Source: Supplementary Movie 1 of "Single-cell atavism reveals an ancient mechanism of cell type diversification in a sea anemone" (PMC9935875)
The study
The authors delete the transcription factor gene NvSox2 in the sea anemone Nematostella vectensis by CRISPR/Cas9 and test what it does in the development of stinging cells. A piercing stinging cell (nematocyte) holds a thick-walled capsule with a coiled tubule that can be everted; the spiny basal part of the tubule is called the harpoon.

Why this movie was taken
It is the wild-type half of a pair; the other movie shows an NvSox2 mutant. An infrared laser (500 µs pulse, full power, through a 20X objective) is aimed at the tentacle tip to provoke its large piercing cells. The juvenile polyp (6-tentacle stage) was immobilised in magnesium chloride and slightly compressed under a coverslip. Single view, transmitted light, no fluorescent marker. The red circle is the laser target, an overlay that can be moved, not a label in the tissue. Some dark specks are dust on the lens. The scale bar appears to read 10 µm. Frame timing is not stated.

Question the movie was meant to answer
How do the stinging cells of a wild-type tentacle tip respond to the laser, and what do any visible structures look like?

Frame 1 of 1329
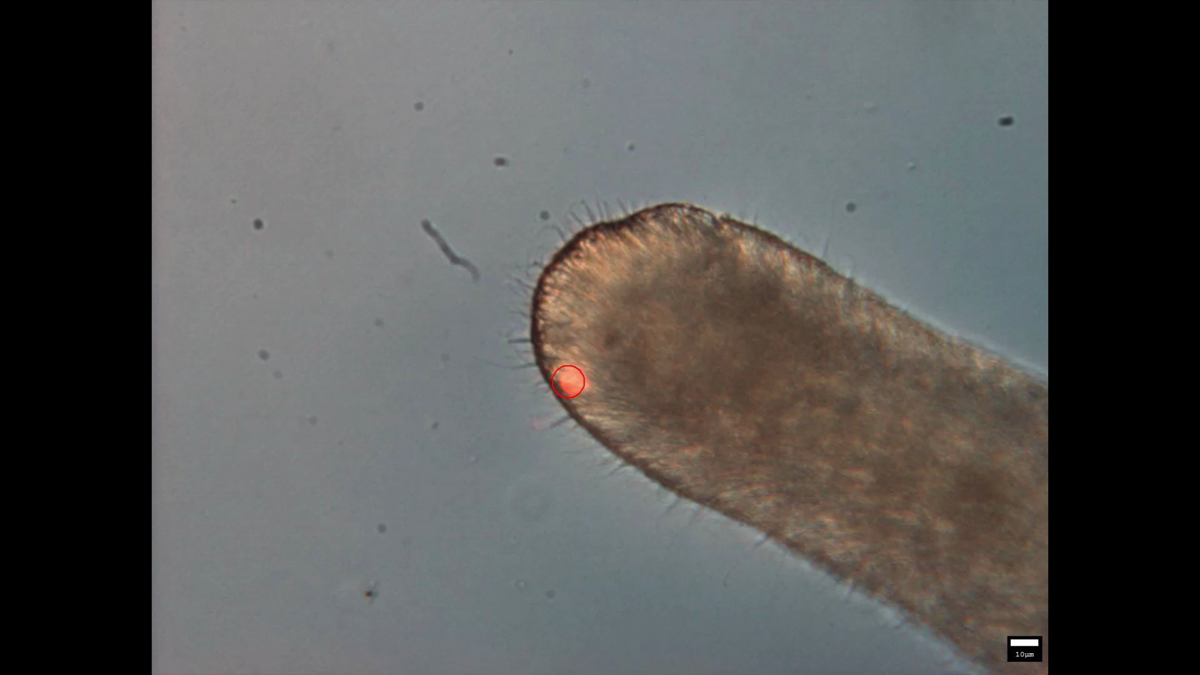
This is the ectoderm at the tip of a *Nematostella* tentacle, a prey-catching epithelium, apparently still intact and undischarged. Its tall, narrow cells stand side by side around the rounded tip, giving the outer layer its radial streaks; some streaks are probably capsules of stinging cells, but individual ones cannot be identified here. Fine hair-like processes project from the surface, probably cilia and mechanosensory bundles of stinging and sensory cells. The darker core should be the inner tissue layer and tentacle cavity.

From other work, a nematocyte builds its capsule inside a Golgi-derived vesicle, with a minicollagen wall around a coiled, inverted tubule. Concentrated poly-γ-glutamate and its cations generate high osmotic pressure. Touch and chemical cues normally trigger calcium entry and exocytosis; the capsule opens and the tubule turns inside out, harpoon first, within milliseconds.

The laser target lies on the ectoderm just beneath the surface. Magnesium suppresses muscle contraction and neural signalling, so a discharge would probably reflect local heating or damage to the cell or capsule rather than normal prey sensing. The test is therefore mainly of what weapon these wild-type cells have built. No everted tubule is visibly attached to the tip, which provides the baseline.

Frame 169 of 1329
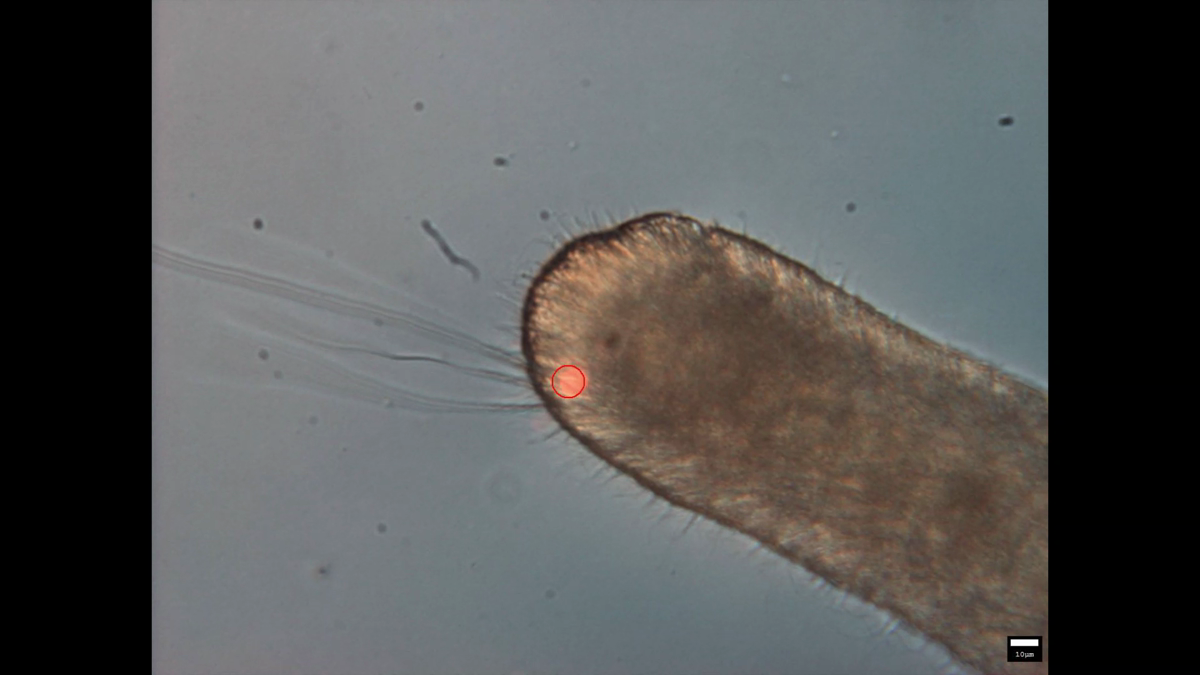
Several stinging cells at the tentacle tip have now discharged, sending everted tubules far into the water from the ectoderm at and just distal to the laser target. No tubule is visible at frame 70. One emerges by frame 73 and a spray by frame 76; the longest reach about 115 µm by frame 85 and the edge of the field soon after.

The middle tubule everts in two stages. It shoots out about 20 µm by frame 79, then hardly lengthens for some 30 frames while its end bends over. From about frame 130 a thinner continuation grows from that end, first curving, then straightening outward, and it exceeds 100 µm by frame 169. From other work, the stiff shaft is ejected and everts first, and the tubule then emerges through it (PMC9205923), so the pause probably falls where harpoon gives way to tubule. Part of the hidden length may lie out of focus.

Heat or membrane damage probably opened the capsules, letting osmotic pressure and stored wall tension drive out the tubules. Elongation normally takes milliseconds (PMC9205923), but without frame timing the speeds here cannot be compared.

The rest of the tip stays undischarged, so the response remains local. The stop at about 20 µm favours a harpoon-bearing nematocyte, but spines are not resolved and spirocyte threads cannot be excluded.

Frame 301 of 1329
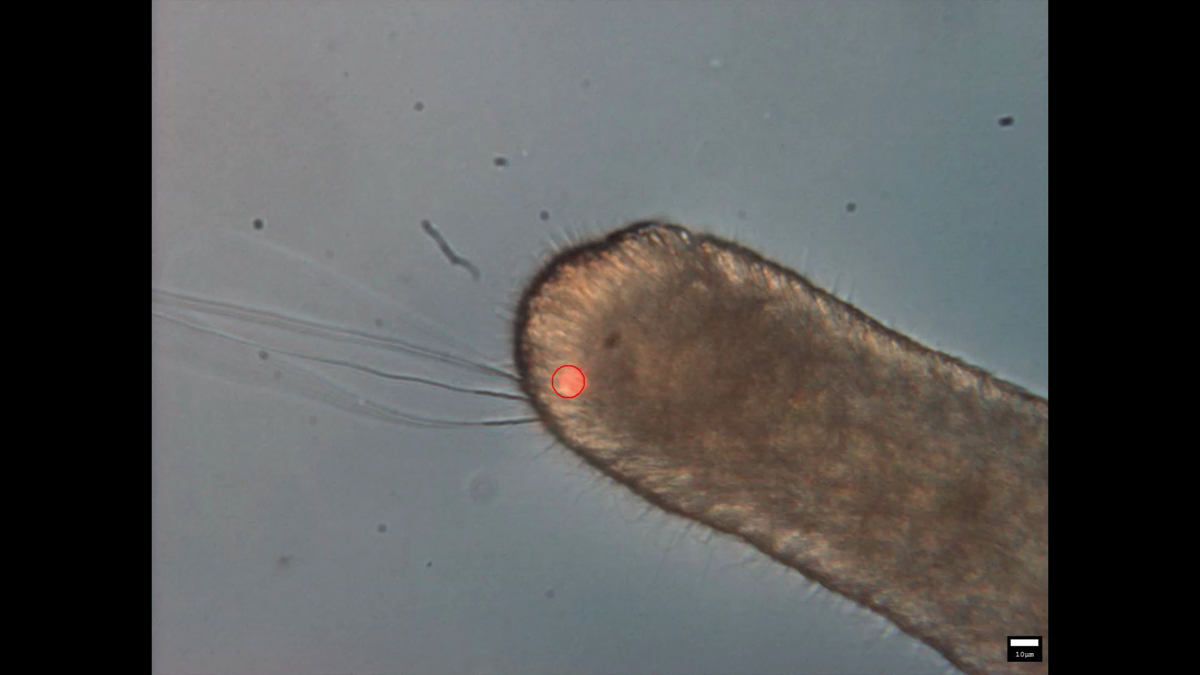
The discharged stinging cells now hold their everted tubules in the water, and no further capsule visibly fires during this interval. The same small group of threads stays rooted in the ectoderm beside the target, probably still attached to spent capsules inside the epithelium. Discharge therefore does not spread to neighbouring cells, although the frames do not show whether another pulse was given.

The tentacle tip creeps about 4 µm, and the threads swing farther at their outer ends than at their bases, as passive tethers would in slow water flow. The middle thread, which had paused and then resumed, can now be followed out of the field, over at least 130 µm. It may have gone on everting, but a focus shift could equally have revealed a faint distal part.

Several bases are now about twice as dark as the shaft beyond, and the change is abrupt, about 20 µm from the ectoderm. That is also where the middle tubule had paused. Nematostella basitrich tubules carry dense spines along their basal 20–25 µm (PMC3145756), so these are probably everted harpoons with the thinner tubule beyond. The spines themselves are still unresolved.

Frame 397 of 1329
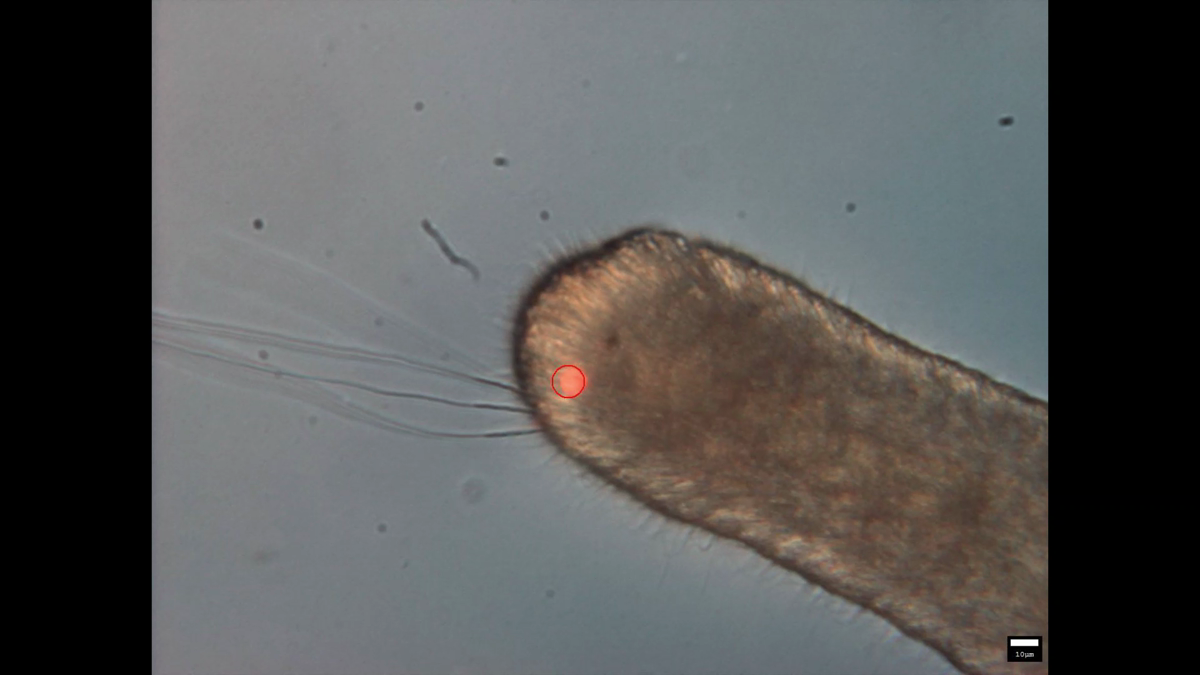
The discharged stinging cells remain spent but anchored: the same threads stay rooted beside the target, and no new tubule appears. With both ends of the long threads not visible together, any further eversion beyond the field cannot be judged.

The tentacle tip drifts about 3 µm until roughly frame 373, then starts back toward its base. The proximal tentacle moves at least as far in both phases, so the whole preparation is shifting under the coverslip, with no sign that the tip bends by muscle. The outer part of the middle tubule swings about 9 µm sideways, roughly twice as far as its proximal part, which supports passive tethers held by capsules still lodged in the ectoderm. The target now overlies slightly different ectoderm, yet no cell there visibly fires, although whether another pulse was delivered is unknown.

Three threads keep a darker basal stretch of about 20 µm with the same abrupt end despite this movement. That persistence favours a real thicker shaft, consistent with a harpoon, but spines remain unresolved.

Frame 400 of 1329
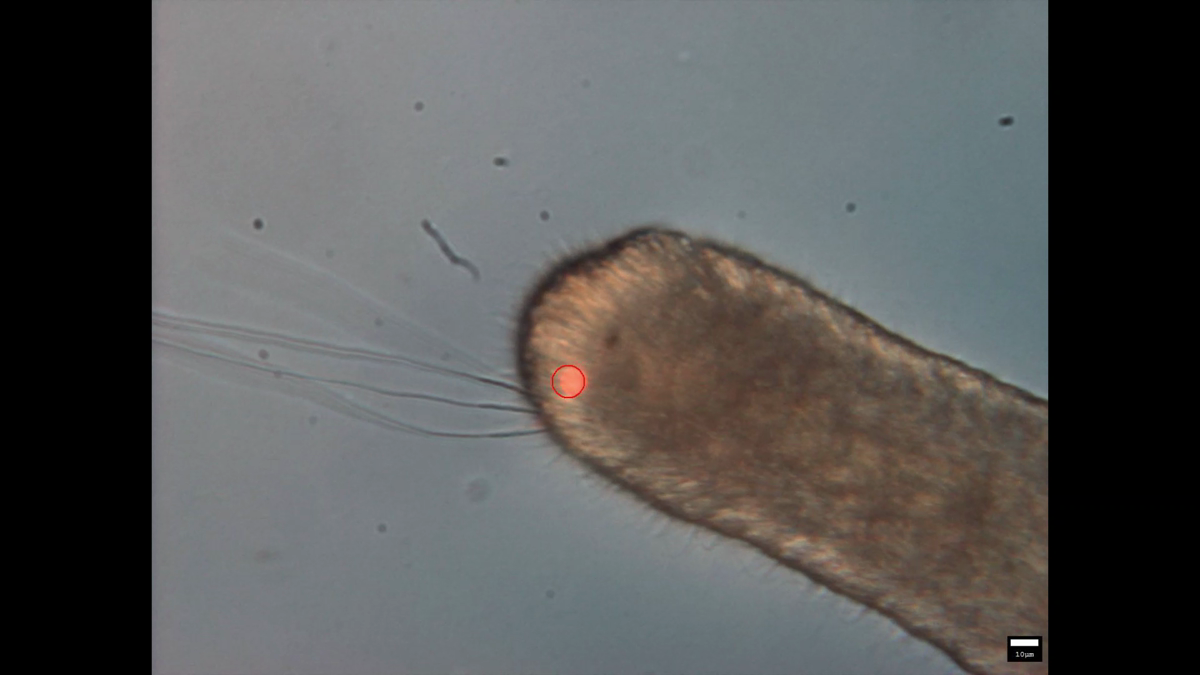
The stinging cells have not visibly responded further over these three frames. The same spent cells hold their tubules, no new capsule fires, and the ectoderm beside the threads shows no clear rupture or swelling.

The tentacle tip moves a little over 1 µm toward its base, continuing the return that began about twenty frames ago but a little faster. The proximal tentacle moves by slightly more, and the tubules travel with the tissue. Muscle contraction would be expected to shorten the tip and pull the threads by their bases, so a small shift of the preparation is more likely. It says little about how firmly the capsules are anchored.

The step brings the target slightly closer to the ectodermal surface. Whether this accompanies aiming or a new pulse cannot be told.

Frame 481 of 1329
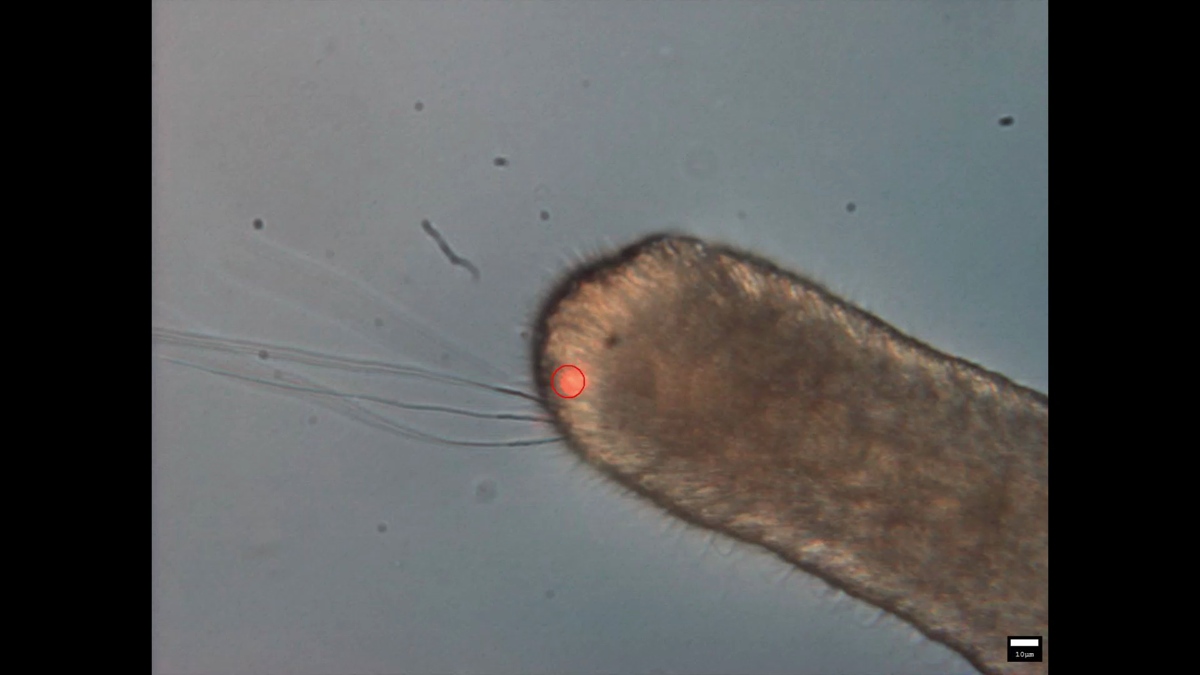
The stinging cells remain in the same spent, anchored state, with no new capsule firing. The tentacle tip wavers only slightly until about frame 467, then by frame 481 moves several micrometres back toward its base. The tubule roots move with the ectoderm, which fits shafts still held by capsules lodged in the epithelium, although the capsules themselves are not visible.

The displacement runs roughly along the tentacle's axis, as a muscular retraction would. However, the visible proximal tissue appears to shift too, the tip does not clearly shorten or thicken, and the particle in the water jumps the same way. Another movement of the preparation or surrounding fluid is therefore more likely, though retraction from outside the field cannot be excluded.

The shift brings the target closer to the outer ectoderm, nearer the capsule openings, but no cell there has visibly fired yet. The darker tubule bases persist, still compatible with harpoons, while the outer parts look paler, probably from a focus change.

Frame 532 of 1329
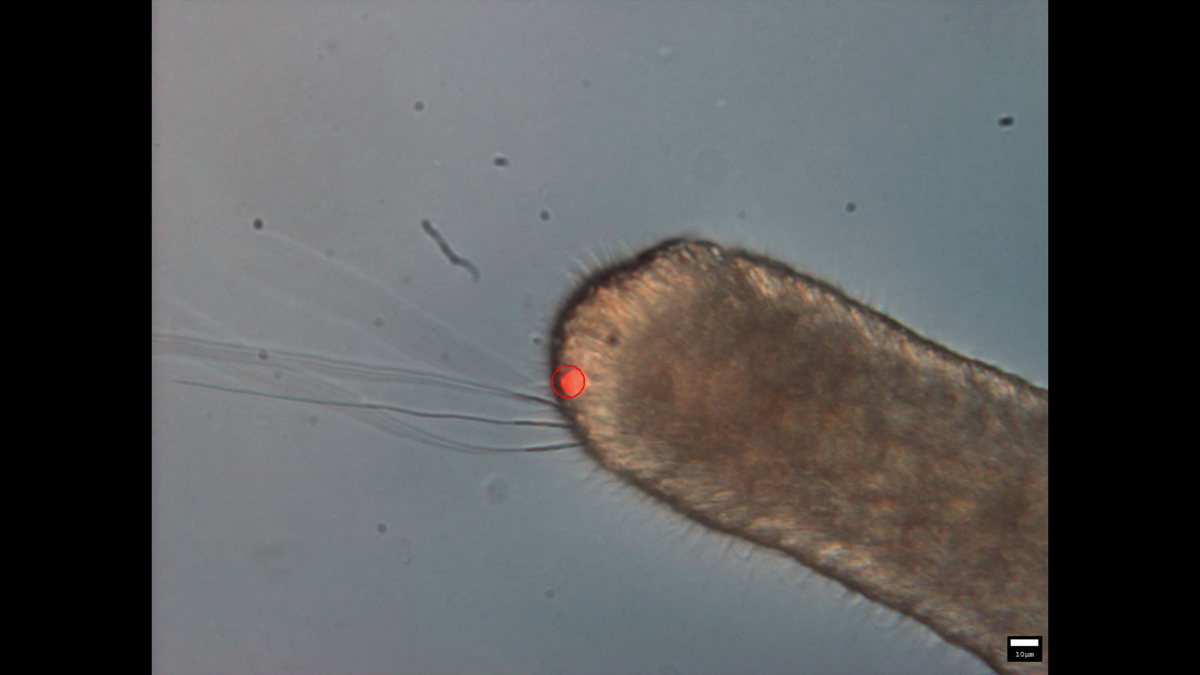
No further stinging cell fires, although the laser target has come to overlie the outermost ectoderm, where capsules open. The tentacle tip gets there in two moves toward the base, of about 3 and 2 µm, with a slight return between them. Proximal tissue, tubule roots and suspended particles move in the same direction, so a shift of the whole preparation, perhaps aiming, explains this better than muscle retraction. The brighter spot at the target is probably scattered guide light and does not show that a pulse was delivered.

The middle tubule now fades out just inside the field, about 140 µm from its root. If this is its true end, eversion has probably finished, but the distal part may simply leave the focal plane.

The lowest thread shows its dark base giving way to a paler shaft about 20 µm from the ectoderm. That further favours a harpoon with thinner tubule beyond, since the boundary moves with the thread, though spines remain unresolved.

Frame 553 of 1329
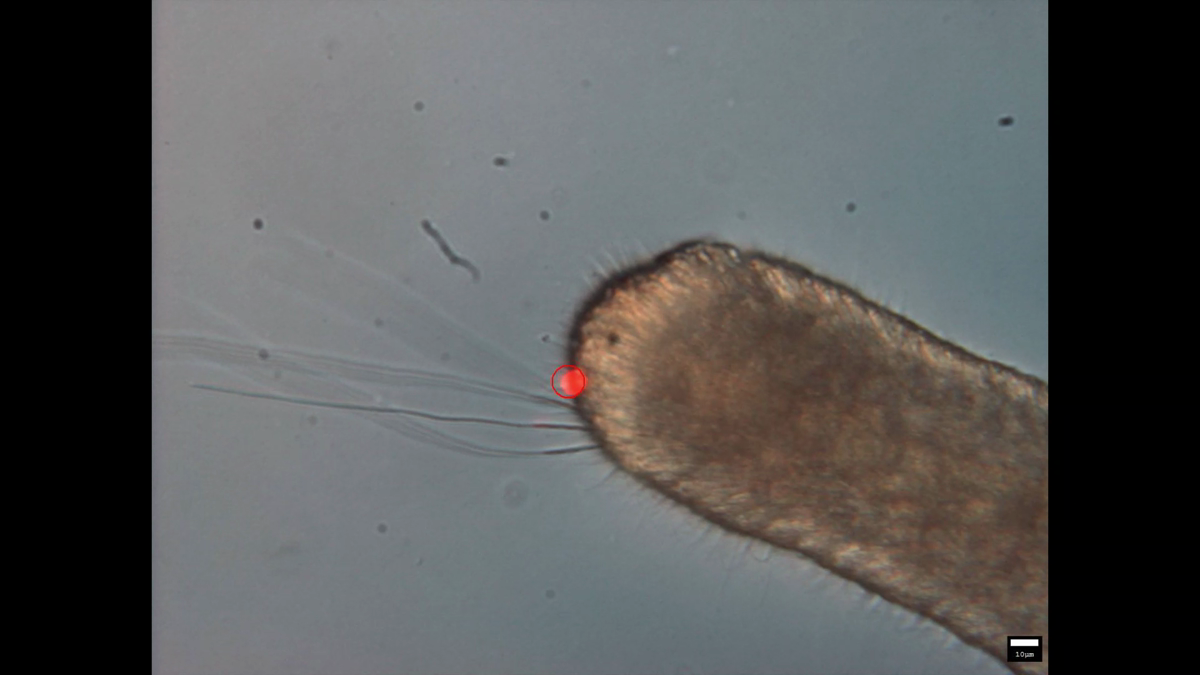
No further stinging cell fires, even though the tentacle tip has moved about 6 µm back toward its base, in small increments, so that the target now straddles the ectodermal surface and the water just outside it. The spent tubules, the proximal tentacle and a particle in the water all shift by a similar distance, which again fits movement of the whole preparation better than muscle retraction. Aim is probably being adjusted onto the apical ends of the surface cells, where an undischarged capsule would open, but no pulse can be inferred.

The middle tubule's apparent end travels with its root, leaving about 140 µm visible. Eversion therefore adds no detectable length here and has probably finished, although a shaft leaving the focal plane would also keep its vanishing point under sideways movement. The dark base of the lowest thread also keeps its extent, consistent with a fixed harpoon region, with spines still unresolved.

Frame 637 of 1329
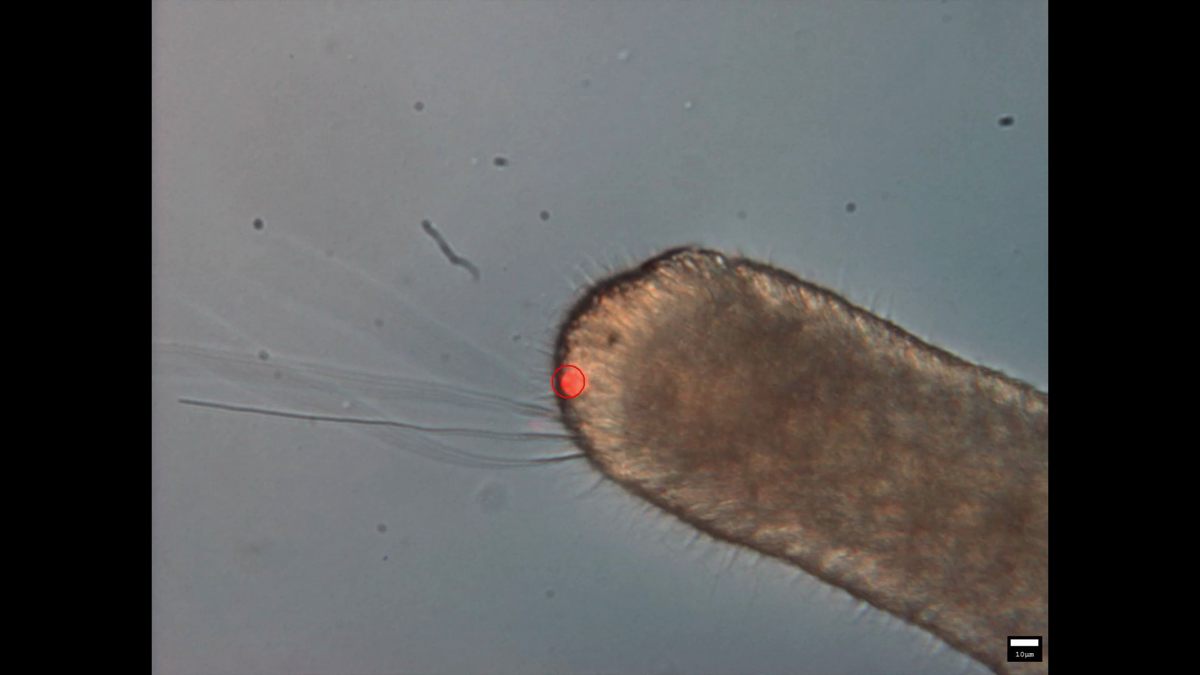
The stinging cells still show no second discharge. The spent cells keep their everted tubules anchored as the tentacle tip, nearly steady until about frame 595, drifts slowly outward by roughly 5 µm, returning the target to the outer ectoderm. The proximal tentacle and a particle in the water shift in broadly the same direction, so a drift of the preparation is more likely than muscular extension. The middle tubule's free end also swings sideways somewhat farther than its root, as a flexible tether in moving water would.

That end now looks dark and abrupt, still about 140 µm from the root. A sharply focused end favours a true tip over a shaft fading out of focus, so this tubule has probably stopped everting. The other threads reach beyond the field, so it may be naturally shorter, incompletely everted or broken.

Its distal shaft is now darker than its base, so focus strongly affects contrast, and darkness by itself is a weak sign of a harpoon. The lowest thread nevertheless keeps its abrupt change about 20 µm from the ectoderm, which defocus would not fix in one place. Spines remain unresolved.

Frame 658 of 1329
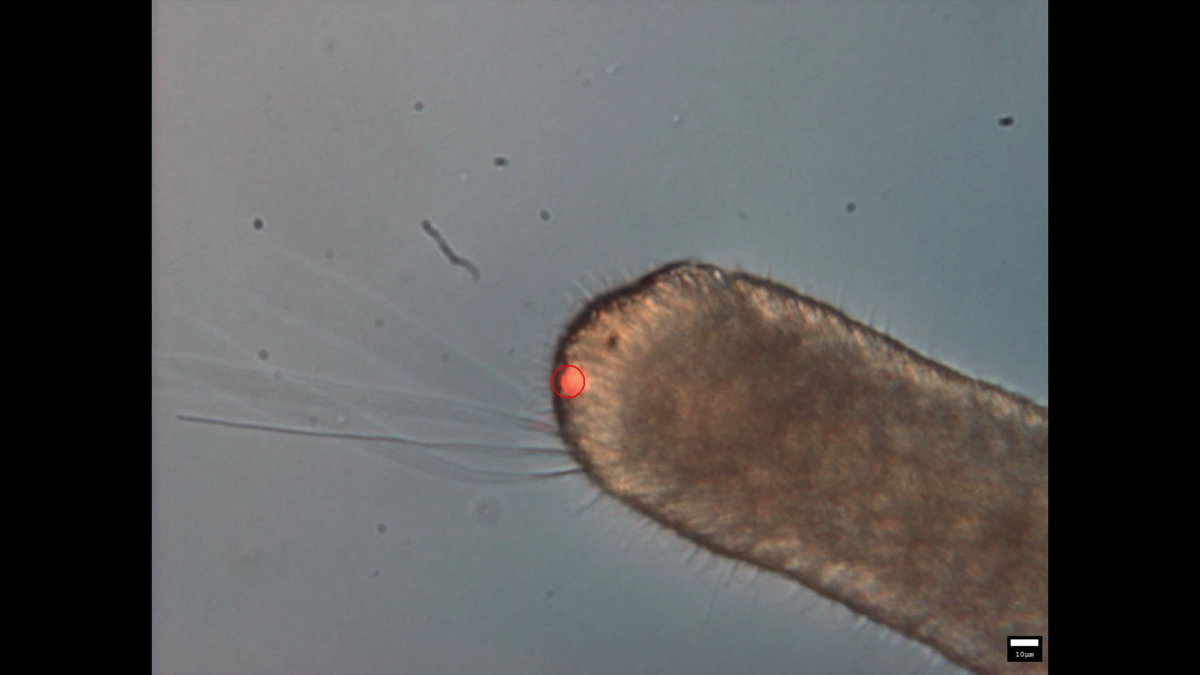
The stinging cells do not fire again, and the spent ones keep their tubules anchored. The tentacle tip is nearly still until about frame 644, then slides about 5 µm sideways. Its proximal part, the tubule roots and the middle tubule's free end all move by about the same distance, and particles in the water move broadly the same way. That fits a shift of the whole preparation, perhaps re-aiming, rather than muscle bending, which should displace the tip more than the proximal tentacle.

The target now overlies outer ectoderm about 25 µm from the middle tubule's root, up from about 20 µm, so it reaches cells farther from those that fired. Their silence shows only that they have not discharged, since no pulse can be identified.

The middle tubule still measures about 145 µm from root to end, further evidence that its eversion is over. Fainter threads splay from the tip on the target side, but changing focus could account for their visibility, and they need not be newly everted.

